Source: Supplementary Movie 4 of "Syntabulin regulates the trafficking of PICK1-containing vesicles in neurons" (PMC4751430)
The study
PICK1 is a peripheral membrane protein that binds several membrane receptors and has been linked to vesicle trafficking. Syntabulin is a kinesin-binding protein. The authors express tagged versions of both in COS7 cells and neurons, film them live, and use drugs in COS7 cells to test what part the cytoskeleton plays in their behaviour.

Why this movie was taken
It is the 'before' recording of a before/after pair for cytochalasin D, a drug that destabilises actin. No drug has been added yet. A COS7 cell expresses RFP-PICK1 (red) and full-length GFP-syntabulin (green); yellow means that the two signals overlap. Single panel, two colours merged, widefield live imaging with a 60x objective, one frame every 2 s for 2 min (61 frames). No clock or scale bar is visible in the frames supplied.

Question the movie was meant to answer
Before any drug, where are the red and green signals in the cell, do they change position over 2 min, and how do they relate to each other?

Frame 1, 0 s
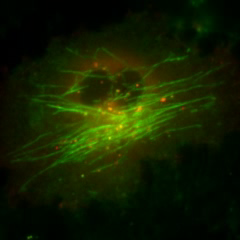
This COS7 cell is making two adaptor proteins whose relationship to each other and to the cytoskeleton is being tested. From other work, syntabulin binds kinesin-1 and couples cargo to this motor, which walks along microtubules. PICK1 carries a PDZ domain that grips receptor tails and a BAR domain that binds curved membranes, and it has also been linked to actin. This recording gives the baseline for asking whether their arrangement needs intact actin.

At this moment GFP-syntabulin coats long, gently curving filaments that crowd beside the nuclear region and fan out toward the cell edges. Their course and syntabulin's kinesin link suggest microtubules, perhaps bundled by overexpression, but no tubulin or actin marker confirms it. RFP-PICK1 instead forms scattered puncta plus a diffuse pool around two dark ovals, probably a lobed nucleus or two nuclei that exclude both proteins. The puncta are probably vesicles or protein clusters. Many lie on or beside syntabulin filaments, and several near the nucleus carry both signals, while others are mostly PICK1. So PICK1 does not coat the filaments as syntabulin does; the two meet mainly at discrete spots. In the dense, thick centre, widefield blur could create some of that overlap. One frame cannot show whether the puncta move.

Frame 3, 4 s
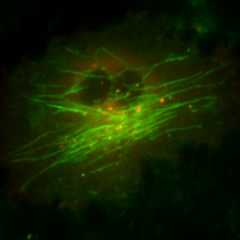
The cell is already shuttling some PICK1 puncta along the syntabulin array before any drug. Beyond the dense bundle, what appears to be one punctum moves outward toward the cell edge, covering most of its path by 2 s and then slowing. On the opposite side, another moves inward, roughly parallel to the filaments. Such short, directed steps in opposing directions fit motor transport on microtubules, probably by kinesin and dynein, though three time points cannot establish the motor.

The outward punctum looks mostly PICK1 at first but carries both signals at 4 s. Either syntabulin was there throughout and the two channels, if captured one after the other, separated while it moved, or it overlapped a syntabulin spot later. So the earlier "mostly PICK1" label may be unreliable for moving puncta.

Most puncta near the nucleus barely move, and the syntabulin filaments keep their layout with slight shifts, so transport is selective on a fairly stable scaffold.

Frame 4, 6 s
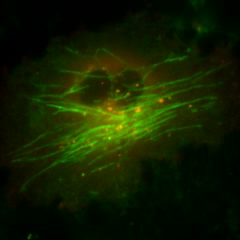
Transport has mostly paused over these two seconds, so PICK1 puncta appear to move in brief runs rather than continuously. The punctum that had travelled outward now stays put near the cell edge and still carries both signals. That makes a momentary crossing less likely, but does not show whether syntabulin rode with it or was already there.

The large PICK1-rich punctum beside the dense array shifts slightly back toward the nucleus, and a few small ones beyond the array nudge over. These steps are too short to distinguish motor pulling from tethered jiggling. Above the nucleus, one PICK1 punctum dims and seems displaced; it may have moved or left the focal plane.

The brightest double-labelled puncta in the perinuclear bundle hold position, probably anchored or crowded among the filaments, while the syntabulin array keeps its layout.

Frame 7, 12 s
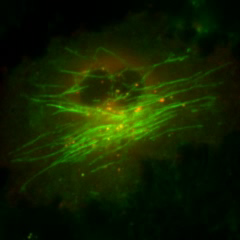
The cell now carries several PICK1 puncta inward, on both flanks of the syntabulin array. The punctum that travelled to the cell edge reverses: it jumps back toward the nucleus by 8 s, then nearly stops. On the opposite flank another creeps inward along the filaments over all three steps, and above the dense bundle a fainter one appears to do the same. Reversal on roughly the same track argues against simple drift and fits a cargo that switches between kinesin and dynein, though neither motor is labelled.

The reversing punctum looks mostly PICK1 as it jumps, then shows both signals once it slows, as on its outward run. This favours syntabulin riding with it and the channels separating during movement, rather than chance overlap.

Below the array one small punctum shifts outward, so traffic is not all inward. The large PICK1-rich punctum only edges outward, undoing its earlier shift and looking more like tethered jiggling. The syntabulin filaments keep their layout.

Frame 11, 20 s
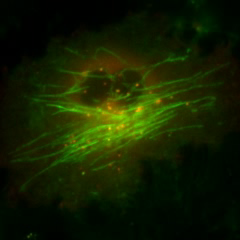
The cell now pulls even the large PICK1 punctum along the array. It advances toward the nucleus in successive steps, more clearly by 20 s, so my "tethered jiggling" reading was too strong; it was probably moving only intermittently. A smaller neighbour also creeps inward. On the opposite flank the punctum that had crept in along the bundle now parks, while a different one beside the first nuclear oval sets off, travels steadily and overlaps the dark oval, presumably passing above or below the nucleus. Puncta approaching from opposite sides argue against whole-cell drift and fit minus-end transport, probably by dynein.

The reversing punctum slips inward around 16 s, then ends farther outward along its filament, another switch consistent with opposing motors. Below the array, a PICK1-bearing punctum that had sat on a short syntabulin filament slides along it, reaching its inner end by about 16 s before slipping slightly back.

The nearly stationary punctum over the other oval also looks more PICK1-rich at 16 s, then double-labelled again. Channel timing or registration may therefore cause such changes, weakening them as evidence of syntabulin exchange. The perinuclear double-labelled puncta and filament layout persist.

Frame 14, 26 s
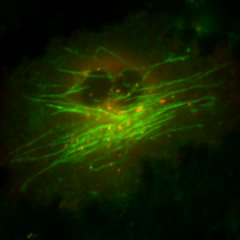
The cell now reverses the large PICK1 punctum: it stops advancing toward the nucleus, hesitates, then steps back outward along the array, mostly between 24 and 26 s. Its PICK1 signal stands out more as it moves, again probably channel timing rather than loss of syntabulin.

Within the dense bundle, one of two adjoining double-labelled puncta moves steadily away along the filaments while its partner stays. Its persistent double label favours syntabulin and PICK1 sharing a moving carrier, so not all bright perinuclear puncta are anchored, as I suggested earlier. Over the first nuclear oval, two PICK1 puncta travel toward the gap between the ovals.

Below the array, a syntabulin-rich punctum approaches the short filament, meets its tip at about 24 s, and by 26 s sits at a hooked end. The filament may be bending or sliding with an attached cargo, though a chance meeting remains possible. So the scaffold itself is locally flexible, while the main array keeps its layout.

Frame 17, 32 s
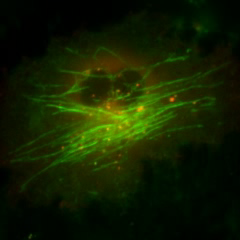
The cell turns the large PICK1 punctum's brief outward step into a sustained run. It advances at every frame, closing on a smaller punctum ahead that moves far less. Such even, filament-parallel progress fits processive motor transport, probably by kinesin, though only syntabulin, not the motor, is labelled. The earlier reversing punctum also moves farther outward, mainly from 28 to 30 s, so outward transport now dominates on this flank.

Below the array, the short filament straightens as the syntabulin-rich punctum separates from its tip and shifts inward. I suggested an attached cargo; any link was brief, and the hook may have been a chance overlap. Along that filament, a PICK1 punctum pauses, then slides inward after 28 s, showing both signals by 32 s, while two nearby puncta barely move. That contrast supports cargo travelling along the filament rather than local drift.

The brightest perinuclear cluster and the main array stay put, so selective, bidirectional traffic continues over a largely stable syntabulin scaffold.

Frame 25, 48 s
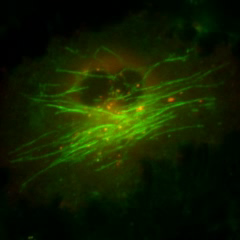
The cell now stalls the large PICK1 punctum's outward run: it barely advances to 38 s, then edges back toward the nucleus before a small outward step. By 46-48 s it stretches along the filament axis. Opposing motors may be pulling it out, or two carriers may be separating; motion during exposure could also elongate it. The smaller punctum ahead has moved farther outward, so neighbouring cargoes behave independently. The reversing punctum also resumes its outward trip, mainly between 34 and 40 s.

Over the first nuclear oval, a PICK1 punctum creeps steadily toward the perinuclear cluster, consistent with dynein-driven inward transport.

The syntabulin scaffold remodels locally too. Beside the second oval, the link between the nuclear rim and the outer strand weakens from about 40 s without disappearing, and the strand bows more. Above the first oval, another filament reaches slightly farther outward. Bending, sliding or end growth could do this, though focus change may explain the weakening. The dense bundle keeps its layout.

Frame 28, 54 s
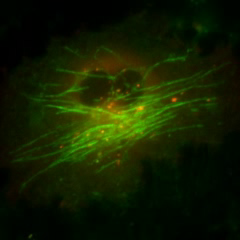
The cell extends its outward traffic on several tracks. The large PICK1 punctum inches outward and rounds up by 54 s without shedding a second punctum, which argues against the earlier idea of two carriers separating. Farther out, the same reversing punctum that has shuttled since the start travels on toward its filament's outer end, mostly between 50 and 52 s, then almost stops and shows both signals. Its label thus returns at each pause, as expected if syntabulin and PICK1 stay on one carrier and the two channels separate only in motion.

Within the dense bundle, a double-labelled punctum slides away from the nuclei at every step while a close neighbour stays put. Its persistent double label strengthens the case that the two proteins can travel on the same carrier, probably a kinesin-driven one. A fainter PICK1-containing punctum also creeps along the syntabulin-lined rim of the second nuclear oval, so transport is not limited to the main bundle.

The bright perinuclear cluster holds position. Above the nuclei, thin syntabulin filaments change shape slightly, though focus may contribute; the main array remains stable.

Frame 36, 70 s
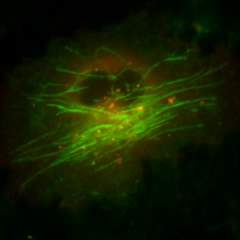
Traffic on the large punctum's flank has switched direction: PICK1 puncta that had run outward now return toward the nuclei. The reversing punctum jumps on to the filament's outer end by 58 s, turns back and retreats until about 68 s, then is already heading outward again at 70 s. The large one follows more slowly after about 58 s. The small punctum ahead of it jumps inward between 66 and 70 s and ends against it, but contact is not evidence of fusion. Their different speeds again fit cargo-by-cargo switching, probably between kinesin and dynein.

Within the dense bundle, one double-labelled punctum keeps moving outward while slowing, and a nearby one travels the opposite way, mostly after 62 s. Shared PICK1 and syntabulin labelling therefore does not dictate outward, kinesin-type movement.

A PICK1 punctum leaves the second nuclear oval's rim by 60 s and moves away above it, close to a thin syntabulin filament. The brightest perinuclear cluster and the main array persist, so the scaffold remains stable while cargo redistributes.

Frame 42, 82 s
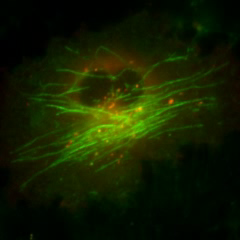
The cell now sends two PICK1 puncta in opposite directions within the same part of the array. At the bundle's far end, one stays parked until about 76 s, then travels inward. Another leaves a small group nearer the nuclei around 78 s and runs outward, and by 82 s the two sit almost side by side. Because these neighbours approach each other, drift or sliding of the whole bundle cannot explain the motion. Opposing motors fit better, or one motor type on filaments of mixed polarity; adjacency does not show fusion.

On the other flank, the earlier reversing punctum runs outward until about 76 s, then turns back, while the large PICK1 punctum nearly stalls. Its small companion stays against it until about 78 s, then leaves and moves outward at each step to 82 s, so the two had docked or merely met, without fusing.

A double-labelled punctum along the bundle's lower side creeps outward, mostly after 74 s. The syntabulin scaffold and perinuclear cluster persist.

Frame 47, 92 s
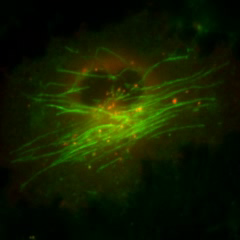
The cell lets the two PICK1 puncta at the bundle's far end meet and then part. They overlap at about 84 s, separate by 86 s, then drift slowly apart, one farther inward and the other outward. They most likely passed each other on neighbouring filaments, although overlap hides their identities and a mutual bounce is possible. Either way, there is no sign that they fused. The inner one now shows both signals.

On the other flank, the large PICK1 punctum creeps outward again after about 84 s. The smaller one ahead also moves outward, while the reversing punctum edges slightly inward, so direction is still set cargo by cargo.

Below the array, a punctum carrying PICK1 leaves the short filament's tip and travels steadily toward the dense bundle, while a syntabulin-rich punctum moves away from it. Over the first nuclear oval, another PICK1 punctum moves away from the perinuclear cluster until about 86 s, then stalls. The main syntabulin array stays put.

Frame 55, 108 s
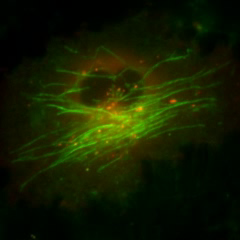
The cell keeps the large PICK1 punctum almost in place while stretching it along the filament axis. It is round at first, lengthens by 98 s, and stays mostly elongated while edging toward the nuclei, ending nearly twice as long as wide. So little travel makes motion during exposure, which I offered earlier, a weak explanation; a deformable carrier pulled by opposing motors, or a tight pair of carriers, fits better. The reversing punctum heads inward, mostly late. Its neighbour, the small punctum that had earlier touched the large one, dips inward until about 96 s and then runs outward past it. During that run the PICK1 image sits ahead of the syntabulin image, which fits one carrier imaged in two successive channels.

Above the second nuclear oval, a PICK1 punctum dwells until about 102 s, then runs away from the nuclei as another approaches it. Along the bundle's lower side, one double-labelled punctum creeps inward while its neighbour slips slightly outward, again arguing against drift.

The syntabulin arch above the nuclei stays sharply bent, as it has been from the start, with only small changes in its curve. The dense array and perinuclear cluster hold their layout.

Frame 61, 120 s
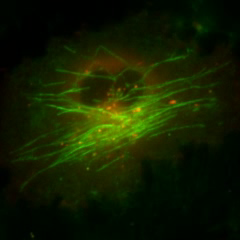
The cell ends its drug-free recording with cargo still moving both ways along the syntabulin array. Within the dense bundle, one double-labelled punctum stays parked until about 114 s, then advances inward in steps, while another farther out creeps inward and a third, below them, slides outward. Beyond the opposite end, the outlying PICK1 punctum finishes its outward run, slows and shows both signals again. The large PICK1 punctum, still somewhat elongated, hardly travels.

Above the first nuclear oval, two PICK1 puncta draw closer and only one is evident by 120 s; overlap, focus loss or fusion could explain this. PICK1 puncta also appear near the short filament's inner tip, their origin unclear.

Beside the first oval a thin syntabulin filament tilts, its inner end swinging away from the strand it pointed to, so single filaments can still pivot or slide. The main array and the bent arch persist. So at baseline syntabulin marks a largely stable, probably microtubule-based scaffold, while PICK1 marks intermittently mobile puncta, many sharing syntabulin signal. This predicts some transport could survive actin loss, but only the after-drug movie can test that.

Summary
The COS7 cell keeps syntabulin on a long-lasting filament array while moving some PICK1 puncta along it. The array's shape and syntabulin's known link to microtubules and kinesin-1 (PMC10287671) suggest microtubules, though no marker confirms this. Traffic is intermittent and runs both ways. One punctum runs toward the cell edge by 4 s, has jumped back by 8 s, reaches its filament's outer end by 58 s, and reverses again near 68 and 76 s. The large PICK1 punctum moves toward the nuclei until about 22 s, runs outward from 26 to 32 s, then stalls; from 98 s it stays stretched. A small punctum touches it at 70-78 s, then leaves and runs outward. At the bundle's far end, two puncta approach by 82 s, overlap near 84 s and separate without sign of fusion. Neighbours moving in opposite directions rule out simple drift and fit cargoes pulled by opposing motors, probably kinesin and dynein. The brightest perinuclear cluster stays in place. Thin filaments bend or pivot near the nuclei, but the dense array survives to 120 s.

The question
The movie answers this largely. Location is clear at 0, 48 and 120 s: syntabulin lines filaments and some puncta, whereas PICK1 forms puncta on or near the array, with a diffuse perinuclear pool. Movement is also clear: the array largely keeps its layout while selected puncta move (0-12, 26-32, 56-82 s) and others stay. PICK1 does not coat the filaments, but many puncta carry both signals, and some remain double-labelled while moving (20-26, 48-54, 114-120 s). In faster runs the PICK1 image leads the syntabulin image by about half a second, whichever way the punctum travels. That fits one carrier photographed first in the syntabulin channel, and makes brief "PICK1-only" moments weak evidence of syntabulin loss. Widefield blur still limits this, and overlap does not prove binding. This baseline alone cannot show whether actin matters. In the companion after-cytochalasin D movie, of what looks like the same cell, filaments persist and puncta move about as often. In another cell, far fewer puncta travel after nocodazole than before. With one cell per treatment, this favours microtubule-based transport without settling it.

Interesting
First, the large PICK1 punctum changes shape: it lengthens at 20-24, 44-48 and especially 98-120 s, and is rounder at 36 and 92 s. During the last stretch it hardly travels. Reconstituted vesicles carrying dynein and a kinesin elongate during pauses in this way (PMC10662051), and PICK1's BAR domain can sculpt membranes (PMC3635866). Two adjoining carriers remain possible, and it also stalls at 70-82 s without stretching. Confidence: high for the shape change, low to moderate for the cause. Super-resolution imaging with a membrane marker and PICK1 BAR mutants could test this.

Second, syntabulin-coated filaments form dense parallel bundles, and the arch above the nuclei is sharply bent from the first frame to the last. Excess syntabulin may bundle or stabilise microtubules, with an obstacle, crosslinks or motor forces holding the bend. Confidence: low to moderate. Comparing expression levels, with tubulin labelling and nocodazole, would help.

Third, PICK1 puncta gather in the gap between the two ovals, from about two at the start to about five after 90 s, while those lying over the ovals do not increase. One can be followed there from outside the first oval (12-88 s), so inward travel contributes. It may collect cargo near the microtubule-organising centre. Confidence: moderate for the gathering, low for its destination. Confocal stacks with a centrosome marker, with and without dynein inhibition, would test this.

